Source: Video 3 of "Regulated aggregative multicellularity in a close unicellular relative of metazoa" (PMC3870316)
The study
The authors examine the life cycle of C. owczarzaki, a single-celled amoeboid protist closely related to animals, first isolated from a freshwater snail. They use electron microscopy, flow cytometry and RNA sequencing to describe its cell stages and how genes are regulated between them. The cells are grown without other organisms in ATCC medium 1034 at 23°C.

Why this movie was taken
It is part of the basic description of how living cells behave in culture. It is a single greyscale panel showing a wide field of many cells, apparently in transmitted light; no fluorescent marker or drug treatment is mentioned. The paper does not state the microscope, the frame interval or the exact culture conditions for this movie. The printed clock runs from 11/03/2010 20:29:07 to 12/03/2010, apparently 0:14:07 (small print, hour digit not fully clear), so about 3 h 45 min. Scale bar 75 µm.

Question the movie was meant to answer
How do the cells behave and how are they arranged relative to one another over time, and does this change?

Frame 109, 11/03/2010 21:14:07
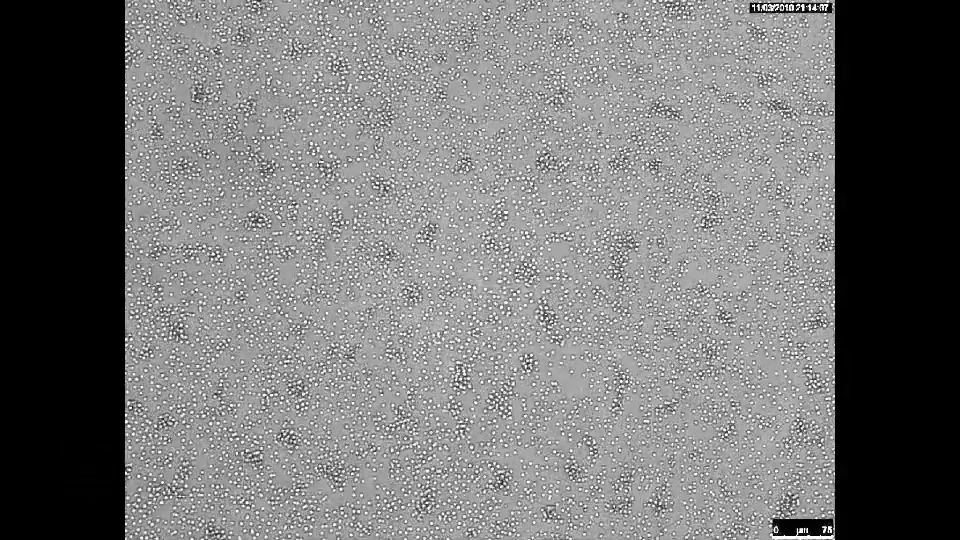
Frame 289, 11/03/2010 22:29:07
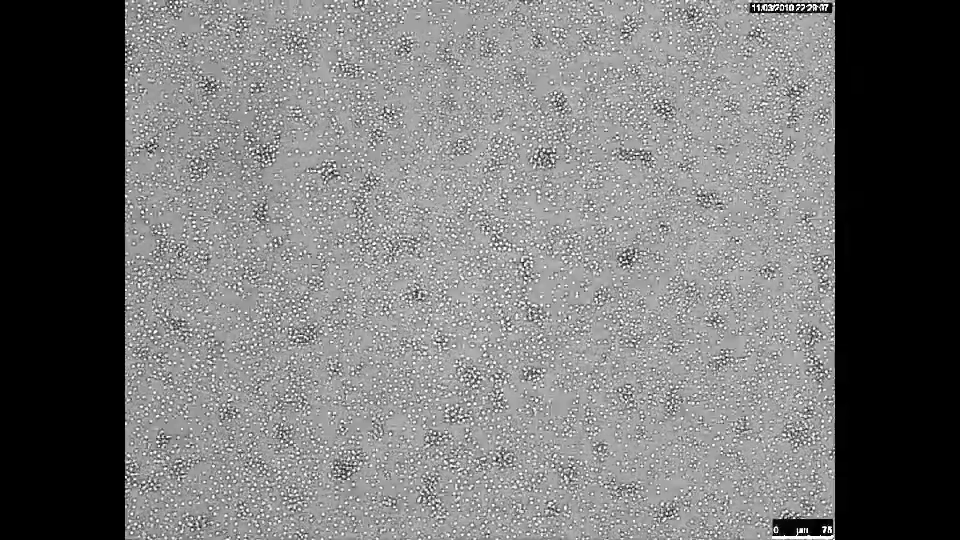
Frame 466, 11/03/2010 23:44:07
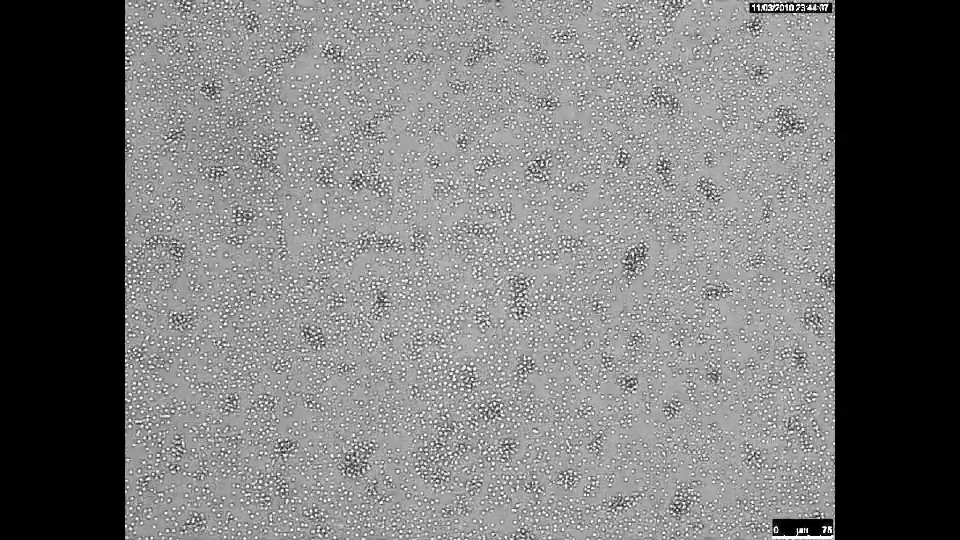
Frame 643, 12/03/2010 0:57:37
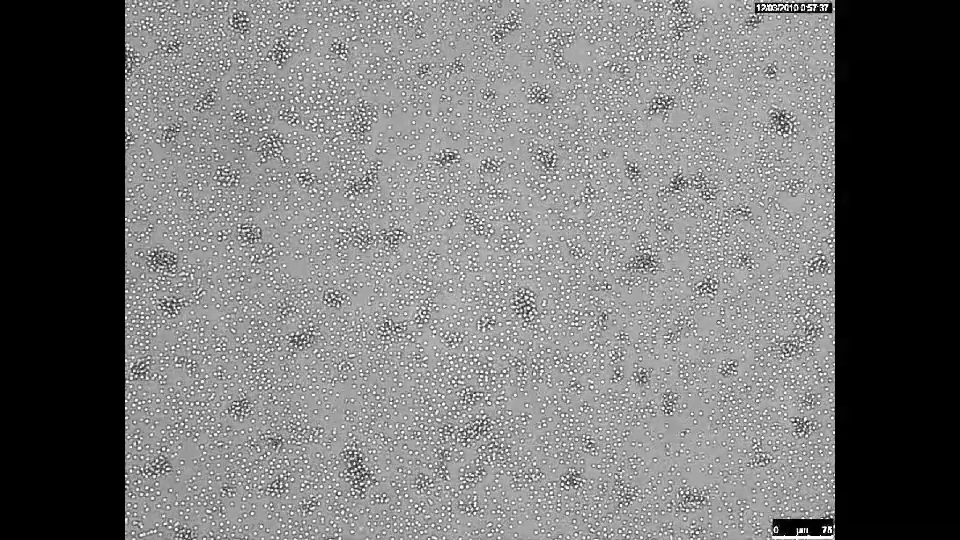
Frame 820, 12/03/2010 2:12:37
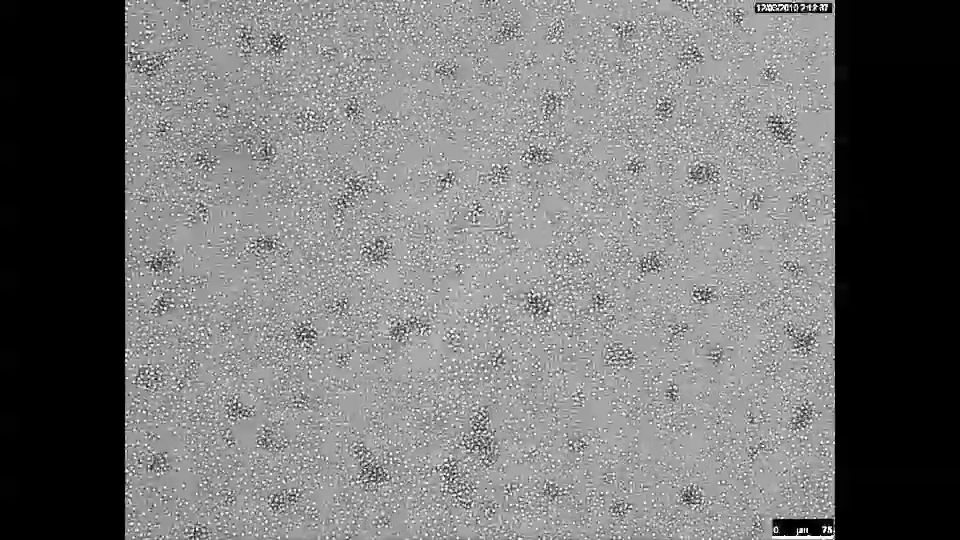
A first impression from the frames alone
Clusters become fewer and larger on average, while the share of the field they cover does not rise. The many ragged groups and strings seen early give way to fewer, rounder, darker clusters among a persistent sea of single cells. The earlier measurements give about 108 to 68 clusters and mean area about 480 to 660 µm², with coverage near 9-10%. Count times mean area falls by about 13%, so clustered area is flat or slightly lower. That is not ordinary aggregation, which should deplete the single cells. It resembles coarsening of a dense phase in balance with a dilute one, by fusion and by loss of small groups. The background describes no such behaviour in routine culture. The droplet analogy is inference, and stacking could hide recruitment.

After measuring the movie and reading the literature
Amoeba clumps merge and darken into fewer clumps
In one film of almost ten hours, loose groups of Capsaspora amoebae mostly merged into fewer, darker (probably thicker) clumps, while the layer of single cells around them stayed about as dense as before.

Two things the claim needs cannot be tested here: cells per cluster, for lack of depth, and repetition in a second field. With that said, the first reader saw something real and overstated one half of it.

Across nine hours (21:14 to 06:14) many ragged patches and strings give way to fewer, rounder, darker clumps in a lasting layer of single cells. Darkness peaks fall from 109 to 59, and a permissive segmentation gives about 88 to 60 clusters with mean area 516 to 709 µm². Strict thresholds do not show the fall, or show a rise, because clusters darken past the cut-off.

The flat coverage is insecure. It holds at the permissive cut-off (8.8 to 8.2%), but a stricter one gives a rise from 4.2 to 5.9%. Outlined at half its own height, each cluster keeps the same mean area and coverage falls, while peak darkness nearly doubles. Isolated cells look optically the same throughout, so this is not focus. Thickening or tightening is the likely reason, though it is inferred. Constant clustered mass does not follow.

Why fewer clusters? My first tracker gave equal fusion and loss, but the two losses I looked at were not disappearances. A second tracker classed 121 cluster ends as 55 fusions, 19 dispersals and 47 unresolved. Splits were common early, nearly matching fusions (26 to 30), and stopped later (none in the last third); new groups also dried up (30, 23, 3). So loose groups first join and part, and later stay joined. Clear dispersals were few and mostly tiny. Surviving large clusters did not spread at the expense of small ones. This speaks against exchange-driven, droplet-like ripening, without excluding it.

Singles outside clusters dip by about 4% in density and end about 5% above the start. An uncalibrated darkness estimate of cluster content moves the opposite way. Modest recruitment followed by dispersal or division would fit; the movie cannot choose. Video 2, at onset, shows fewer groups with rising coverage and fewer loose spots, so these measures can detect ordinary aggregation, and flat coverage does not repeat.

The source paper captions the movie as aggregation and describes compaction; Figures 2, 3, 4 and Figure 4 supplement 1 give no cluster kinetics. Fusion of Capsaspora aggregates is published, and coalescence over hours then dissipation is stated for lipid-induced ones. This is a new case of known behaviour. Confocal counts per cluster would settle the rest.

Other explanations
1. Droplet-like coarsening with dense and dilute phases in balance (about 0.1). For: singles not depleted; fusion occurs; the smallest quarter of clusters was lost 59% of the time in 60-step windows, the largest 1%, though threshold flicker also gives that and losses are overcounted. Against: only 19 of 121 ends are clear dispersals; surviving large clusters shrink in area (median ratio 0.90) and surviving small ones do not (1.13); the log-log exponent of cluster radius varies 0.03 to 0.11 with cut-off, so no power law.
2. Recruitment of singles hidden by stacking and offset by division (about 0.35 as contributor). For: darkening; late rise of singles. Division was not scored; the paper reports low proliferation in aggregates and falling proliferation as cultures age, but the age of this culture is not given.
3. Dispersal of loose groups back into the layer (about 0.25 as contributor). For: late rise in singles, 19 dispersals. Against: those were mostly very small groups.
4. Pure focus or contrast artefact (under 0.05): single-cell profile stable.
5. Segmentation choice: explains the flat-coverage half well (about 0.7), not the fall in peaks.

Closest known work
Nearest: PMC9170242 (opened in passages): six-day time-lapse in low-adherence wells; wild-type cells accrete into round aggregates that fuse when close and never split, leaving few isolated cells. Same: rounding and fusion. Left as new: the persistent single-cell layer over nine hours, and early splits of loose groups (31 by the tracker, not each checked by eye).
PMC13171883 (opened in passages): states, citing Ros-Rocher 2021, that lipid-induced aggregates coalesce over several hours before dissipating. Differs: added inducer. The 2021 paper was not found by search.
PMC10959527 (opened): packing density in aggregates depends on Hippo kinases and actomyosin; no cluster-number kinetics in the passages read.
PMC13366479 (opened): Ministeria aggregation; passages concern fusion of cells, not clusters.
PMC3422298 (opened): search words for coarsening had no match.
PMC3870315 (opened): commentary on the source.

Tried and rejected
A single fixed threshold as basis (trends reverse between 20 and 35). Loss counts from the first tracker (two of two viewed losses not real disappearances), replaced by a check. Power-law growth (exponent depends on cut-off). Growth of large clusters at the expense of small (not seen). Focus drift. Bright spots inside clusters as cell counts (in-mask spots fall while darkness rises). Searches on coarsening of cell clusters gave no closer biological match.

